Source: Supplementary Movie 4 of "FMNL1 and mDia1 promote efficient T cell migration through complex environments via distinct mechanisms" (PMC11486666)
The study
The authors compare two actin-polymerizing proteins, FMNL1 and mDia1, by filming activated mouse T cells lacking one or the other in lymph nodes, on flat adhesive surfaces and in 3D collagen gels.

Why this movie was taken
It is the low-density 3D condition. T cells from wild-type (WT), FMNL1 knockout and mDia1 knockout mice were activated ex vivo, labelled with different cell dyes (CFSE, CTV or CTFR), and embedded together in 0.5 mg/mL collagen with 100 ng/mL of the chemokine CXCL10. Imaging began after about 2 hours at 37°C. Single panel, live confocal: WT green, FMNL1 knockout cyan, mDia1 knockout red. Colours mark genotype only; the collagen is not labelled. Lines in the same colours show each tracked cell's path over the prior 10 min. Z-stacks (3 µm steps) were taken every 30 s; the view is probably a maximum projection. The clock (min:sec) runs 0:00 to 29:59. Scale bar 50 µm.

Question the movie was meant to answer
How do T cells of the three genotypes move in a low-density 3D collagen matrix, and do they differ?

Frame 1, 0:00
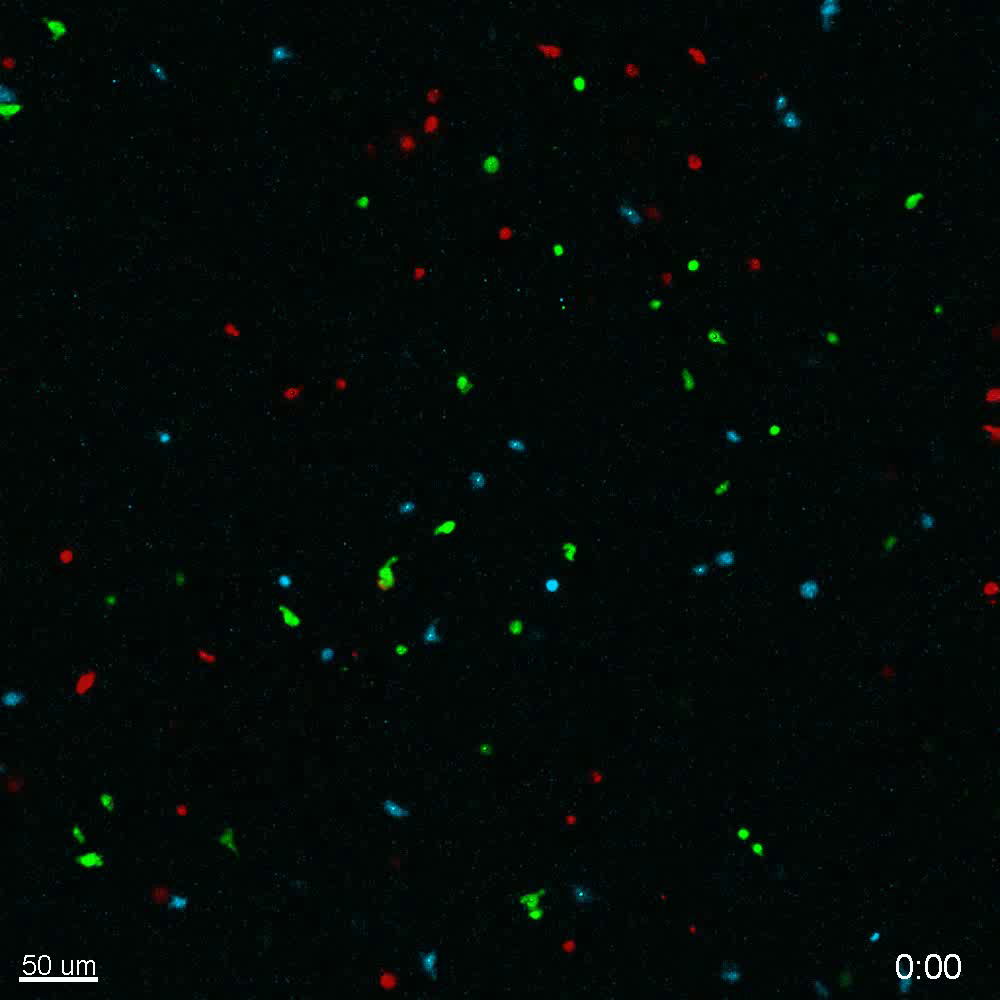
Activated T cells of three genotypes share one collagen gel, so wild-type, FMNL1-knockout and mDia1-knockout cells face the same fibres and the same CXCL10. A T cell in such a matrix usually crawls in an amoeboid way: actin polymerization pushes out the front, while actomyosin contraction squeezes the rear and helps bring the nucleus, its bulkiest part, through gaps. CXCL10, sensed through CXCR3, promotes polarity and motility; mixed evenly into the gel, it should stimulate movement without setting a direction. FMNL1 and mDia1 both nucleate and elongate unbranched actin filaments, so the test is whether losing either one slows or stalls migration. At 0.5 mg/mL the pores are probably wide, which should demand little squeezing and may soften any defect.

After about two hours in the gel, the cells lie scattered and mostly apart, so most have room to move independently. Each genotype includes both compact, round cells and elongated or irregular ones. Several wild-type cells carry a narrow extension, perhaps a trailing uropod, and some knockout cells of both kinds are also stretched, so neither formin seems strictly required to break symmetry. The round cells could be resting, unpolarized or dying. Shape alone cannot show who is migrating, and no paths have accumulated yet.

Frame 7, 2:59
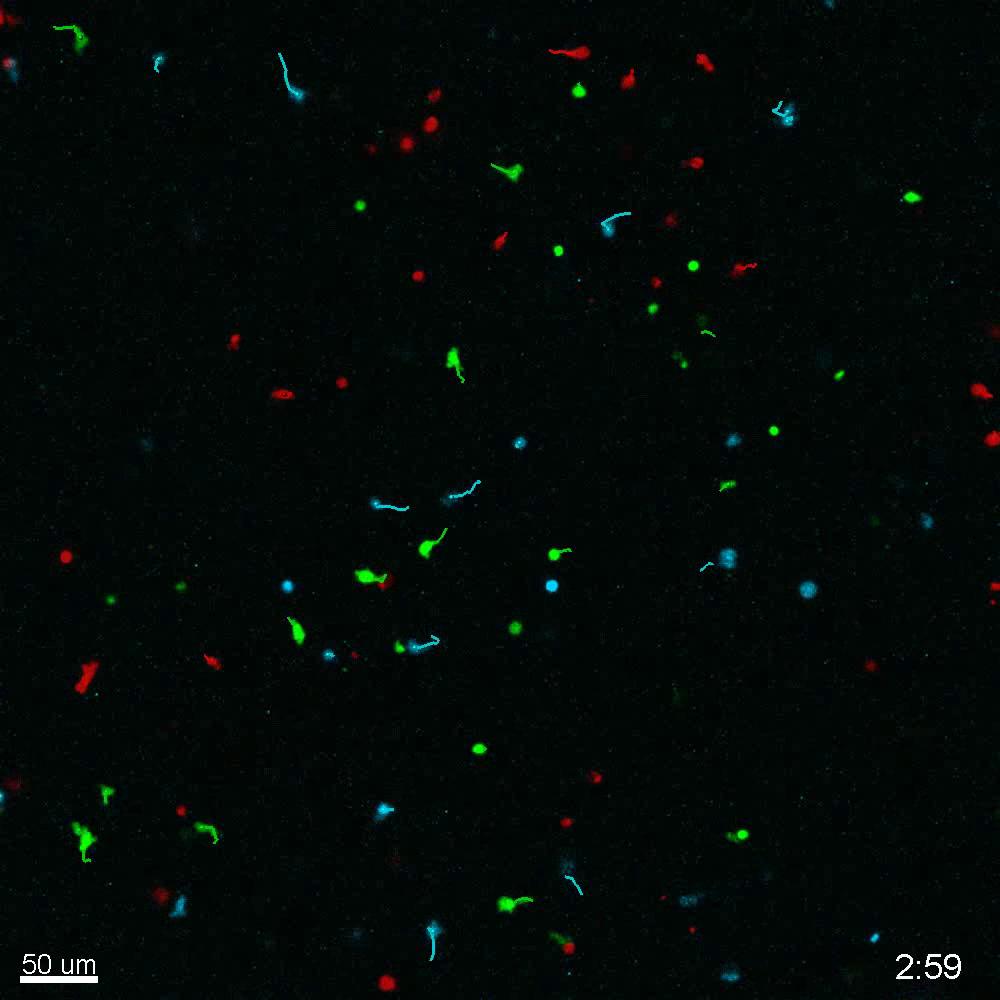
Cells of all three genotypes are now crawling, so loss of either formin alone does not abolish motility in this loose matrix. The fastest cells include an FMNL1-knockout that covers about 28 µm in three minutes (roughly 9 µm/min) and an mDia1-knockout that covers about 20 µm. Several wild-type cells advance 15–20 µm. Remaining actin nucleators, such as Arp2/3 or the other formin, probably keep the front protruding. Paths point in different directions, as expected if CXCL10 stimulates movement without guiding it.

Roundness is not a fixed state: one wild-type cell that began round elongates and moves off, so it was unpolarized rather than dead. Many other compact cells of every genotype stay in place, including a cluster of mDia1-knockouts. One wild-type cell advances with its narrow end behind, supporting the uropod reading. More mDia1-knockouts seem to linger, but three minutes is too short to call that a defect.

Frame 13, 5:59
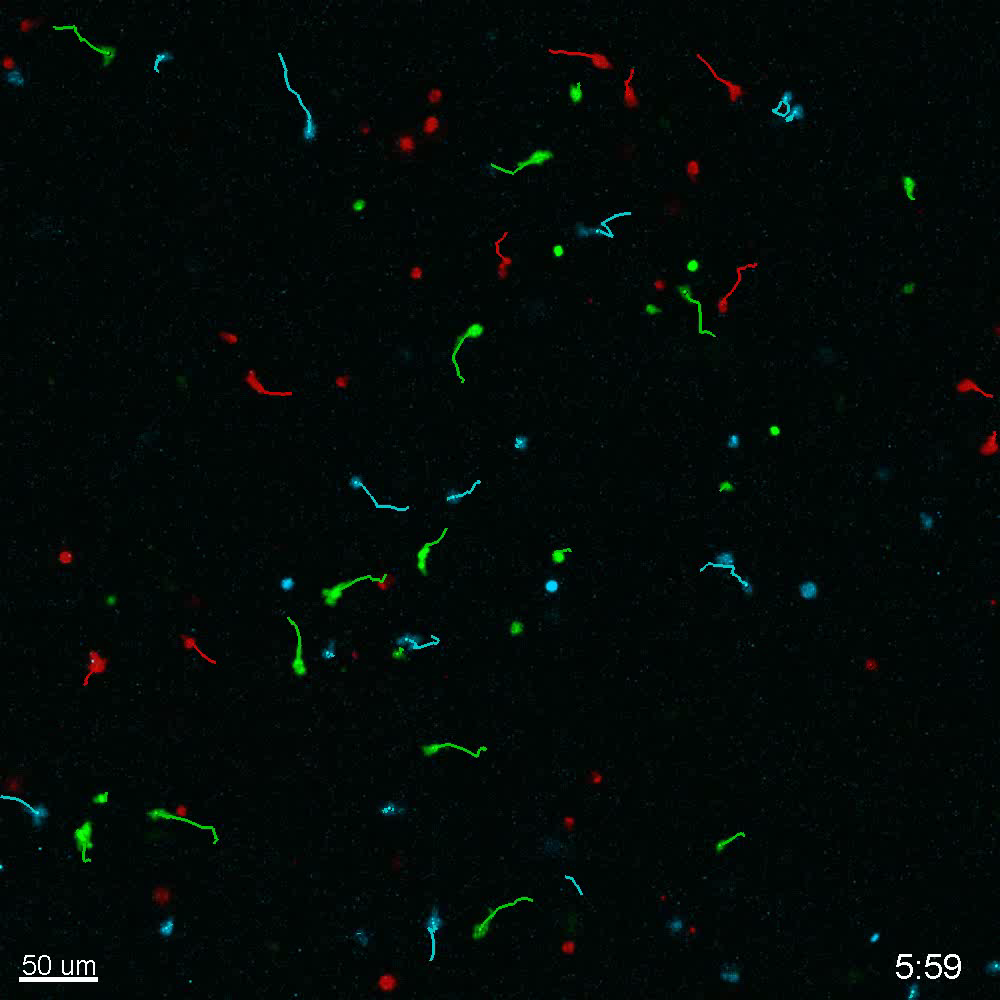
T cell migration here is intermittent: cells of every genotype switch between rounded pauses and polarized runs. A wild-type cell that was round and still at 2:59 first becomes irregular, then elongates and covers about 30 µm (10 µm/min or more). That order fits symmetry breaking, probably by a new actin-rich front with contraction at the opposite pole, followed by sustained crawling. Stopping happens too: one FMNL1-knockout that ran early barely advances now.

Several mDia1-knockouts that had lingered now set off, moving roughly 20–27 µm, which weakens my earlier hint that they stay put. The cluster of round mDia1-knockouts remains stationary, however, as do compact cells of the other genotypes.

Movement does not guarantee displacement. Two FMNL1-knockouts that began as close neighbours have come together and overlap in projection, so the small loop in one path may partly mix the two. Another FMNL1-knockout turns sharply. A large wild-type cell, which joined a smaller wild-type neighbour by 2:59, stays almost in place; the pair's changing outline belongs to two touching or overlapping cells. Other FMNL1-knockouts run fairly straight, so turning is not clearly genotype-specific.

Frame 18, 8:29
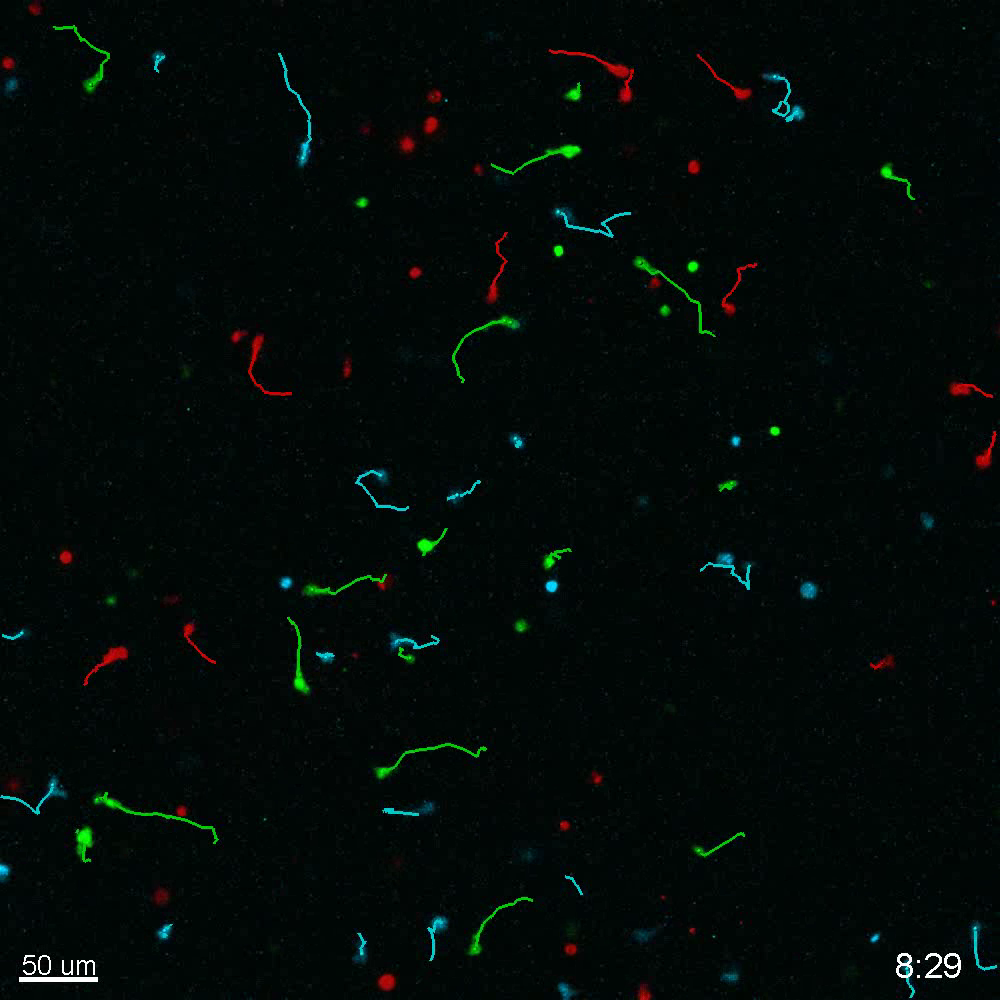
Wild-type cells now make the longest runs. At least two travel about 34 µm in 2.5 min, near 13 µm/min, whereas the faster knockouts of either genotype cover roughly 24 µm. This may hint that each formin adds speed or persistence, but a handful of chosen cells cannot establish that, and movement in depth is hidden.

Switching between states continues. One elongated wild-type cell shortens, draws back slightly and becomes compact, ending its run, probably as its front collapses and the cell body catches up. In the other direction, a previously stationary FMNL1-knockout sets off for about 24 µm, and a compact mDia1-knockout stretches and begins to shift, so cells lacking either formin can still repolarize.

Two FMNL1-knockouts make sharp turns, one nearly doubling back. Of the two FMNL1-knockouts that had come together, one crawls away while the other stays, so the meeting did not trap both. A wild-type cell also turns sharply, so redirection, perhaps when a new protrusion outcompetes the old front, remains shared. The mDia1-knockout cluster stays put, as do several round wild-type and FMNL1-knockout cells.

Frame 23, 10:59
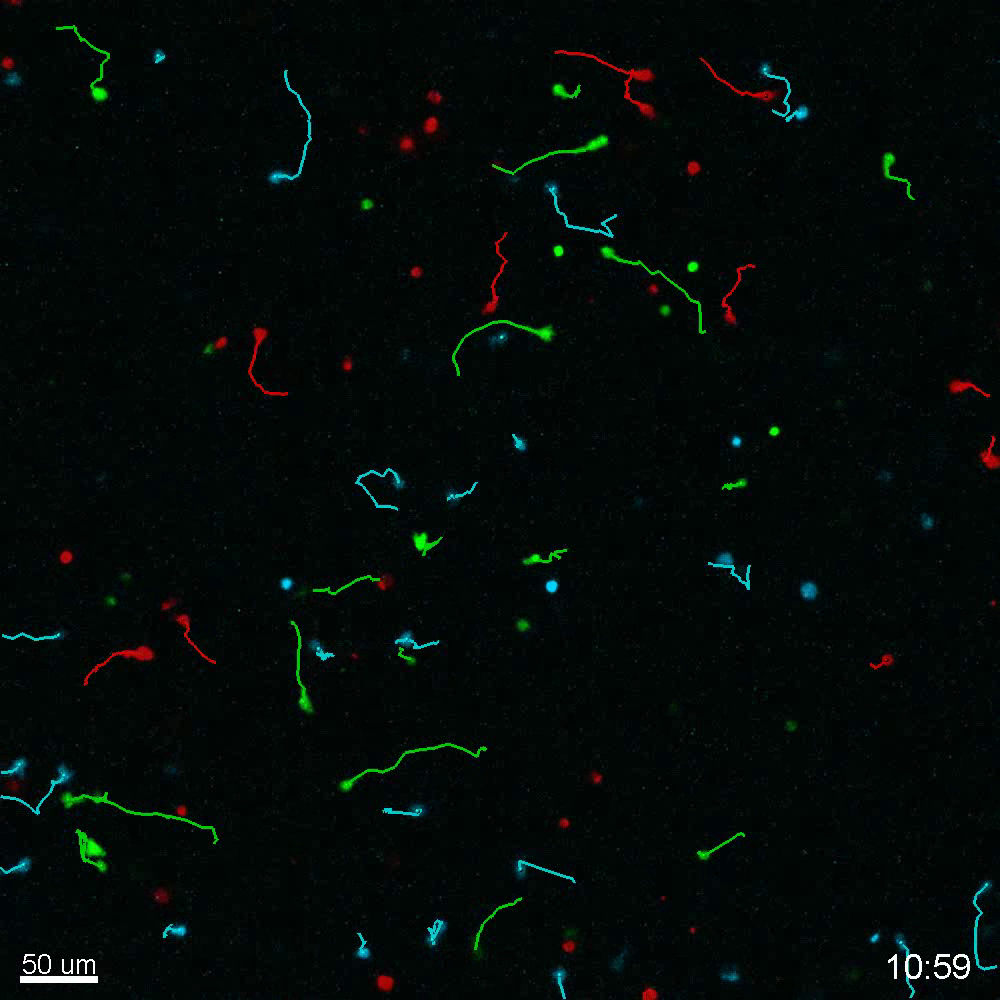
Wild-type cells lose their apparent speed lead: their longest runs are now about 20–25 µm in 2.5 min, while one FMNL1-knockout advances nearly 30 µm and another about 25 µm. This weakens my earlier hint that losing FMNL1 limits runs; intermittent motility probably shifts the ranking. The faster mDia1-knockouts manage about 15–18 µm and several barely move, so reduced speed remains possible for that genotype, though unproven.

An FMNL1-knockout that had travelled fairly straight turns sharply and keeps crawling, so it can still redirect its front. The large wild-type cell and its smaller neighbour start to come apart: the small one stretches away on one side, giving the pair a branched outline, and the drawn path appears to double back where the two cells overlap. A compact wild-type cell becomes lobed without yet advancing.

Two wild-type runners fade, probably by crawling out of the imaged depth, while other cells appear. One FMNL1-knockout's path jumps roughly 35 µm within 30 s, implausibly fast for T cell crawling: the earlier cell had vanished, and the path was joined to a different, dim cell.

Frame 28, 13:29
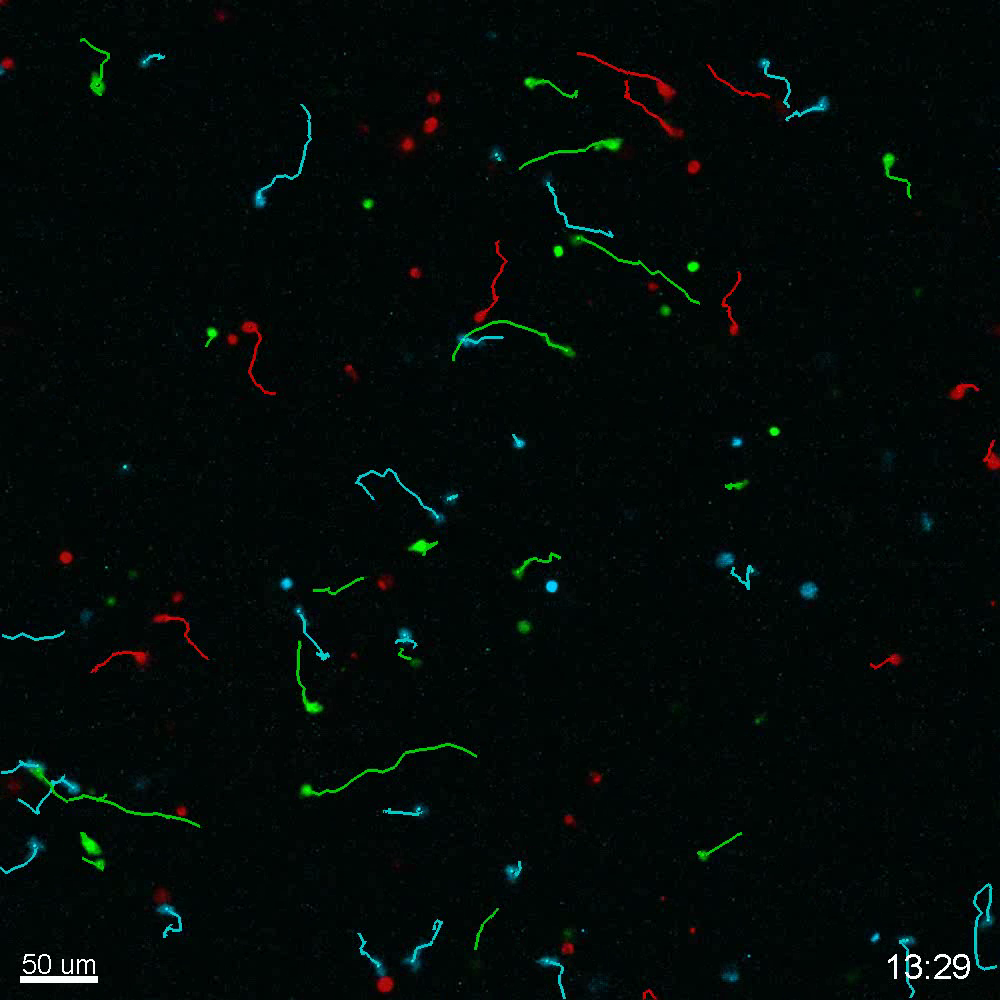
Cells without FMNL1 can run as fast as any wild-type cell here. One that had nearly doubled back by 8:29, then covered only about 12 µm in the next 2.5 min, now crawls about 34 µm in 2.5 min, near 14 µm/min and matching the best wild-type run at 8:29. Its turn and slowing were therefore temporary, not a lasting failure to move. Another FMNL1-knockout that had wavered in one spot sets off, covering much of its roughly 25 µm in the first minute, as if one front had finally won.

The fastest mDia1-knockout advances about 20–24 µm, not far below the leading wild-type cells (26–30 µm), which weakens the hint of a speed defect. Another turns sharply, while a third nearly stalls and the round cluster stays put.

Wild-type cells pause too: two earlier runners slow to under 10 µm. The large wild-type cell separates fully from its smaller neighbour and becomes compact without travelling. One wild-type runner turns toward two FMNL1-knockouts, but the projection cannot show whether they touch.

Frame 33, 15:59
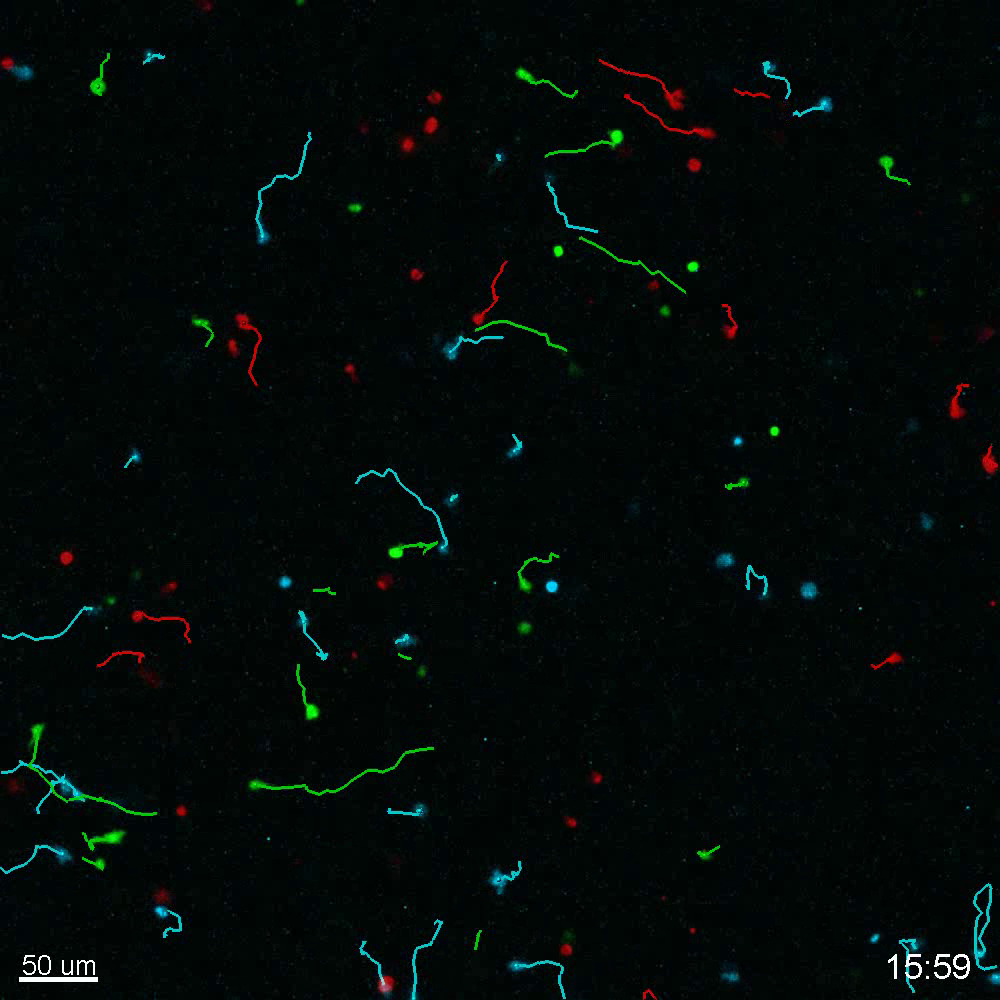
Runs in this gel differ greatly in length, from a few minutes to more than ten, and the ranking of genotypes shifts again. One wild-type runner keeps its direction and adds about 33 µm (13 µm/min), making roughly 120 µm of path in ten minutes, whereas another that was elongated rounds up and nearly stops. The best clear FMNL1-knockout runs are about 25 µm. One FMNL1-knockout covers most of its 20 µm early, then stalls.

The leading mDia1-knockout manages about 20 µm, and others that had been moving barely advance, so the hint of slower movement returns, still unproven. One of these slows as its front forks, perhaps because two protrusions compete; on ICAM-1-coated slides, T cells lacking mDia1 are known to form multiple unstable pseudopods (PMC3832380).

A spindle-shaped wild-type cell that had stayed nearly in place shifts about 17 µm with a narrow tail behind, then compacts, consistent with rear retraction. The wild-type runner near two FMNL1-knockouts turns sharply and crawls away about 24 µm, so any encounter was brief. The mDia1-knockout cluster stays put.

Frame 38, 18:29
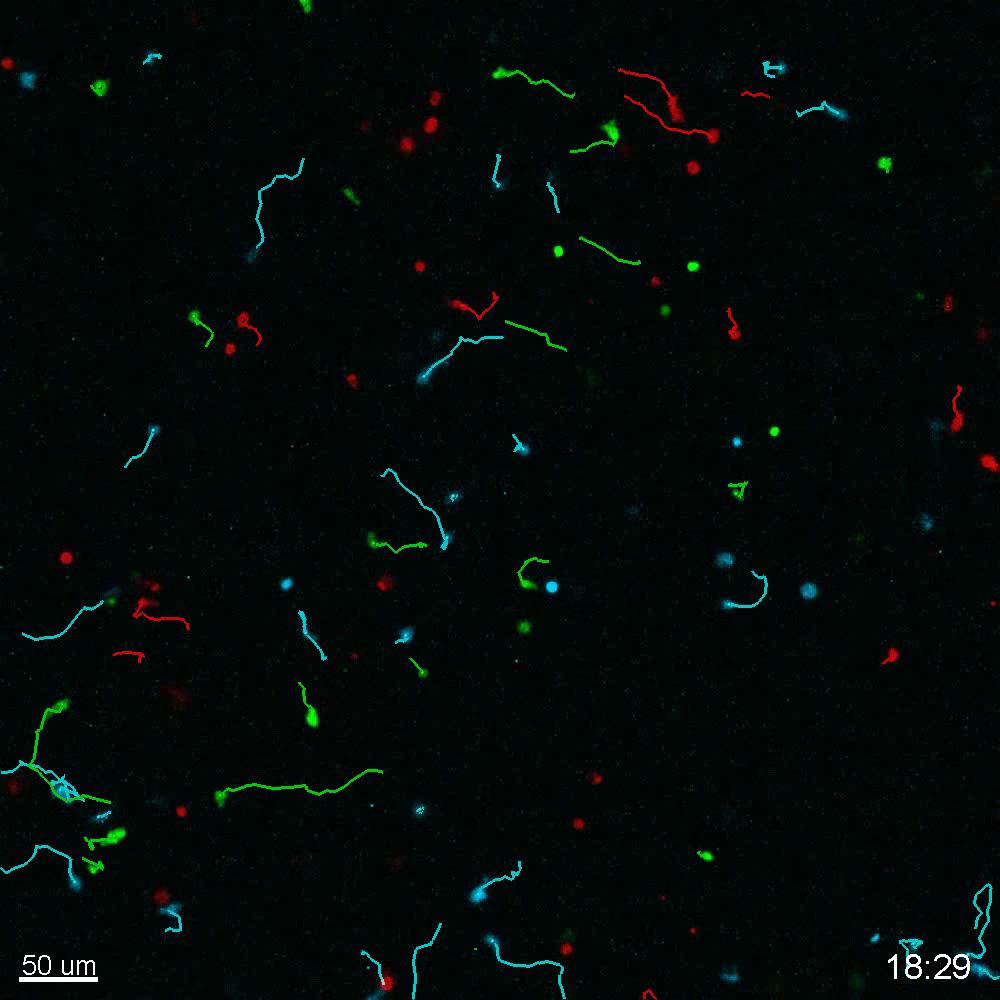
Stopped T cells often keep testing their surroundings instead of going inert. Three wild-type cells that had been compact become lobed with almost no displacement, including one that had just finished a run. Their actin is probably still driving protrusions, with no single front yet dominating.

Where one front wins, crawling resumes. An irregular FMNL1-knockout stretches out and moves about 16 µm, and another that had zigzagged follows a smooth curve for roughly 25 µm. The FMNL1-knockout that had been fastest at 13:29 remains stalled.

The best FMNL1-knockout runs (about 25 µm in 2.5 min, 10 µm/min) match the wild-type leaders (about 24 µm), including the long runner that still holds its direction. The leading mDia1-knockout covers about 17 µm with a sharp turn. Others shift under 10 µm, one of them with a branched front. mDia1-knockouts have now trailed in three of the last four intervals, which strengthens the hint of slower movement, though depth and the choice of cells still limit it. Their round cluster stays put.

